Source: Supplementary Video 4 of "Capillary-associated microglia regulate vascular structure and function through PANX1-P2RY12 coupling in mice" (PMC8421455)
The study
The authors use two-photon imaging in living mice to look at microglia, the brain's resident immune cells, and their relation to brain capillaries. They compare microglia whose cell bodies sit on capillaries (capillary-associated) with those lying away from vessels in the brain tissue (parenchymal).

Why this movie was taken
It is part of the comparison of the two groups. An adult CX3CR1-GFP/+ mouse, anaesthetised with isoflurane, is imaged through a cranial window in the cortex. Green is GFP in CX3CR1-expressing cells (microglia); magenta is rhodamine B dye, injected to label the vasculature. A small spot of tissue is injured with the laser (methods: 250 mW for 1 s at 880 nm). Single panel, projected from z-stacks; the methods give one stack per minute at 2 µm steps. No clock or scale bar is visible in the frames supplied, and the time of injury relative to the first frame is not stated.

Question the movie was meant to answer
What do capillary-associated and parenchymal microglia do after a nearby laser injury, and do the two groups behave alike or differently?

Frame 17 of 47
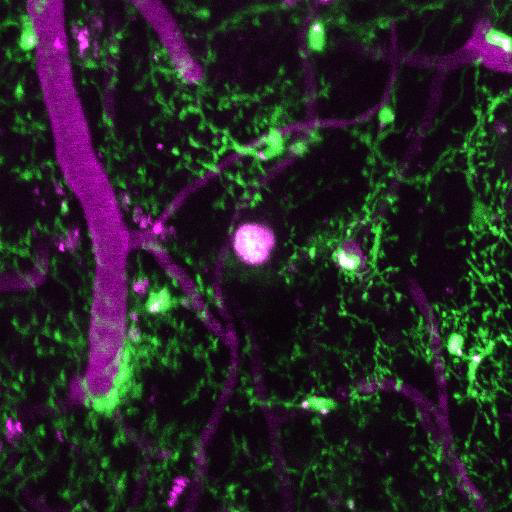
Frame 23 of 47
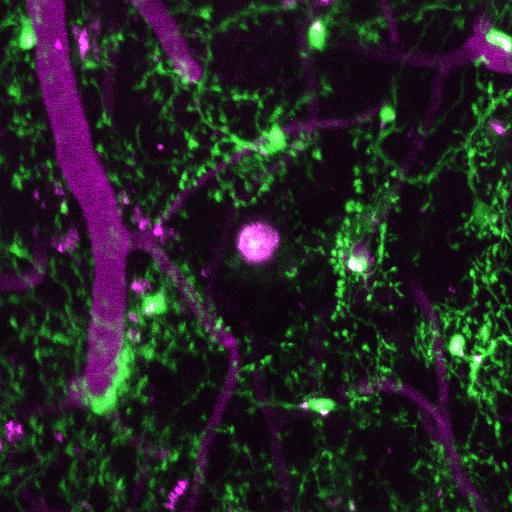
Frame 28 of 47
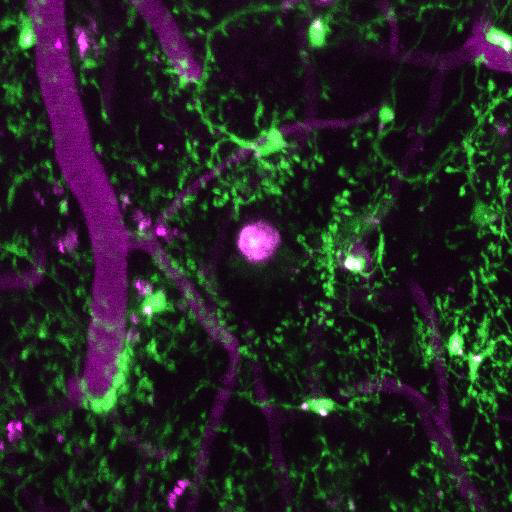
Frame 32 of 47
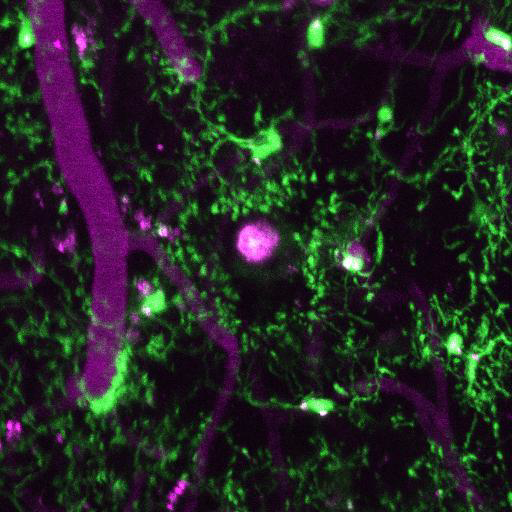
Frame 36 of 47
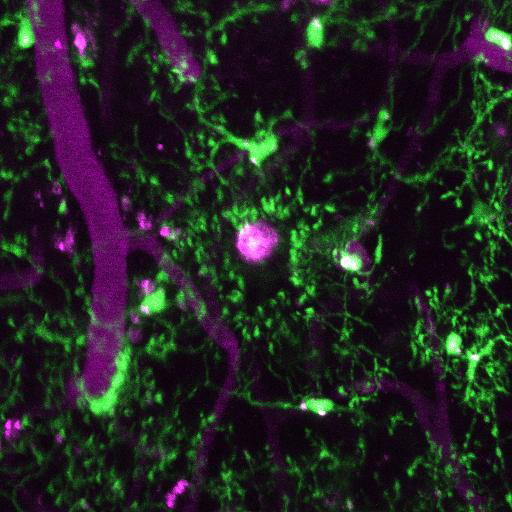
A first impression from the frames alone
A spot bright in both channels sits at the wound-facing or leading-process side of several somata after injury. Seen: a small pale spot, bright in both channels, occupies the wound-pointing corner of the capillary-associated soma from about frame 31 to 47. A similar spot appears at the wound-facing lobe of the second soma from about frame 32. In the spindle-shaped soma, the spot lies under the cell body early on and appears nearer its extended process late. Inference: these could be lysosomal or lipofuscin granules, or ingested dye, carried by a reorienting microtubule organising centre. That would mean the cell body polarises even though it barely travels. Known: organelle and centrosome repositioning accompanies polarised uptake or migration in other immune cells. A pale spot near the capillary-associated soma also exists before injury, so relocation rather than new formation is the claim to test.

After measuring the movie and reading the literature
A glowing granule leads one microglial cell body
In a living mouse brain after a small laser wound, in one of four microglial cells examined, a bright granule that was already there slid into a branch pointing roughly at the wound one to two frames (about minutes) before the bulk of the cell body squeezed in after it.

What cannot be shown comes first: this is one movie, with no second injury, no z-stacks and no organelle label. The claim that survives rests on one event in one of four cells.

Adult microglia here carry compact granules that glow in both channels. The first reader proposed that after a laser wound they relocate to the wound-facing side of three cell bodies. The spots are real and are present before injury, but the cells differ.

The clear case is the round soma, about 50 um from the wound. Its granule jittered by about 1 px per frame until frame 29, jumped 5 px, and ran 27 px (about 8 um) along a branch, 19 degrees off the wound direction; chance would do as well about one time in nine. The soma then drained through a narrow neck into the new position, with its green total nearly constant. In frames 30-31 the granule was 11-14 px beyond the bright green front, which caught up in frames 32-33; after that they moved together. Against a true lead, dim green in the branch began to rise at the same time, and a second granule trailed at the rear.

The other three do not repeat it. In the capillary-associated soma the spot was already wound-side, and most of the change is the soma sliding and reshaping behind it. The spindle cell has two separate static granules, misread as one that moved. In the cell beside the wound, the bright lobe was wound-side before injury and less so after.

Best explanation: the spots are lysosomal lipofuscin, known in CX3CR1-GFP microglia. In one cell a granule sat at the front of a translocating body. Whether it was pulled ahead by an organelle cluster or carried at the tip of flowing cytoplasm is untested, as is whether the wound caused the move.

The source paper reports only process extension. Fig. 3g shows this field, and the round cell is visibly elongated by 30 minutes, but this is neither marked nor measured; the supplement adds nothing. The nearest paper opened, in zebrafish, shows the centrosome entering the engulfing branch while lysosomes stay mostly in the soma. What is left as new is a single mouse event.

The decisive test is cheap: follow red-channel granules in the original stacks of the paper's other injury recordings, with uninjured time-lapse as control, and ask whether the granule's branch predicts where the soma goes.

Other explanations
1. Passive marker carried at the tip of cytoplasmic flow: 0.4, the main rival. For: after frame 32 granule and green front move together, and dim green enters the branch with it. Against: bright soma green lags by 2-3 frames.
2. Movement along the thickest existing branch or spontaneous soma movement, unrelated to the wound: 0.35. Direction agreement of 19 deg has an 11% chance level, and only 16 frames of baseline exist.
3. Two cells swapped by focus drift: 0.1. Against: conserved green sum, visible neck, and stable brightness of other somata checked.
4. Depth change hidden by projection: part of the apparent jump could be movement in z; not testable without stacks.
5. Vessel signal overlapping the soma: 0.05; compact spots move with cells while capillaries do not.
6. Dye or debris newly taken up from the wound: 0.05, present at frame 1. Earlier uptake of injected rhodamine as the label: 0.15.
7. GFP bleed-through: rejected; round soma is red 78 at green 217, capillary-soma spot red 153 at green 183, and the round-cell granule survives bleed subtraction.

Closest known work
Nearest opened: PMC9674339 (passages), zebrafish microglia. Same: the centrosome moves into one branch before engulfment, followed by Rab5 endosomes. Differs: labelled organelles, apoptotic neurons, and lysosomes stayed mostly in the soma and did not enter branches. Left as new: one adult mouse event in which a lysosome-like granule enters a branch and the soma follows.
PMC8973892 (opened, passages): autofluorescent granules in CD68+ lysosomes of CX3CR1-GFP microglia, all 16 fixed cells imaged, in soma or nearby processes. Same spot type; no injury or granule motion in the passages read.
PMC13476746 (opened, passages): microglial migration to a cortical laser lesion, 4 h intervals over 72 h, with leading processes; also processes at 45 min. No organelle order in the passages read.
PMC13137944 (opened, passages): review of Golgi-outpost to centrosomal microtubule switch on activation; no granule tracking in the passages read.
PMC4916329 (opened, passages): process response to hyperactive axons; no soma migration seen.
PMC4289176 (abstract only): organelles and centrosome move before nucleokinesis in migrating neurons; same order, different cell.

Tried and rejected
Spindle relocation (two static spots). General wound-ward polarisation (2 of 4 cells against; alignment precedes injury in the two that move). Field drift (static spots move 1.4-2.6 px). Tracker switching at frames 29-30. My first lead time used the soma centroid, which any front-placed granule would beat; it was replaced by the green-front comparison, where the lead holds at entry for thresholds 150 and 190 but not 110. Discarded: tracks dot150, dot155 and s335, which missed their targets; the round-soma mask during the squeeze (area 43 px at frame 37); the 213-peak population list, full of process tips.

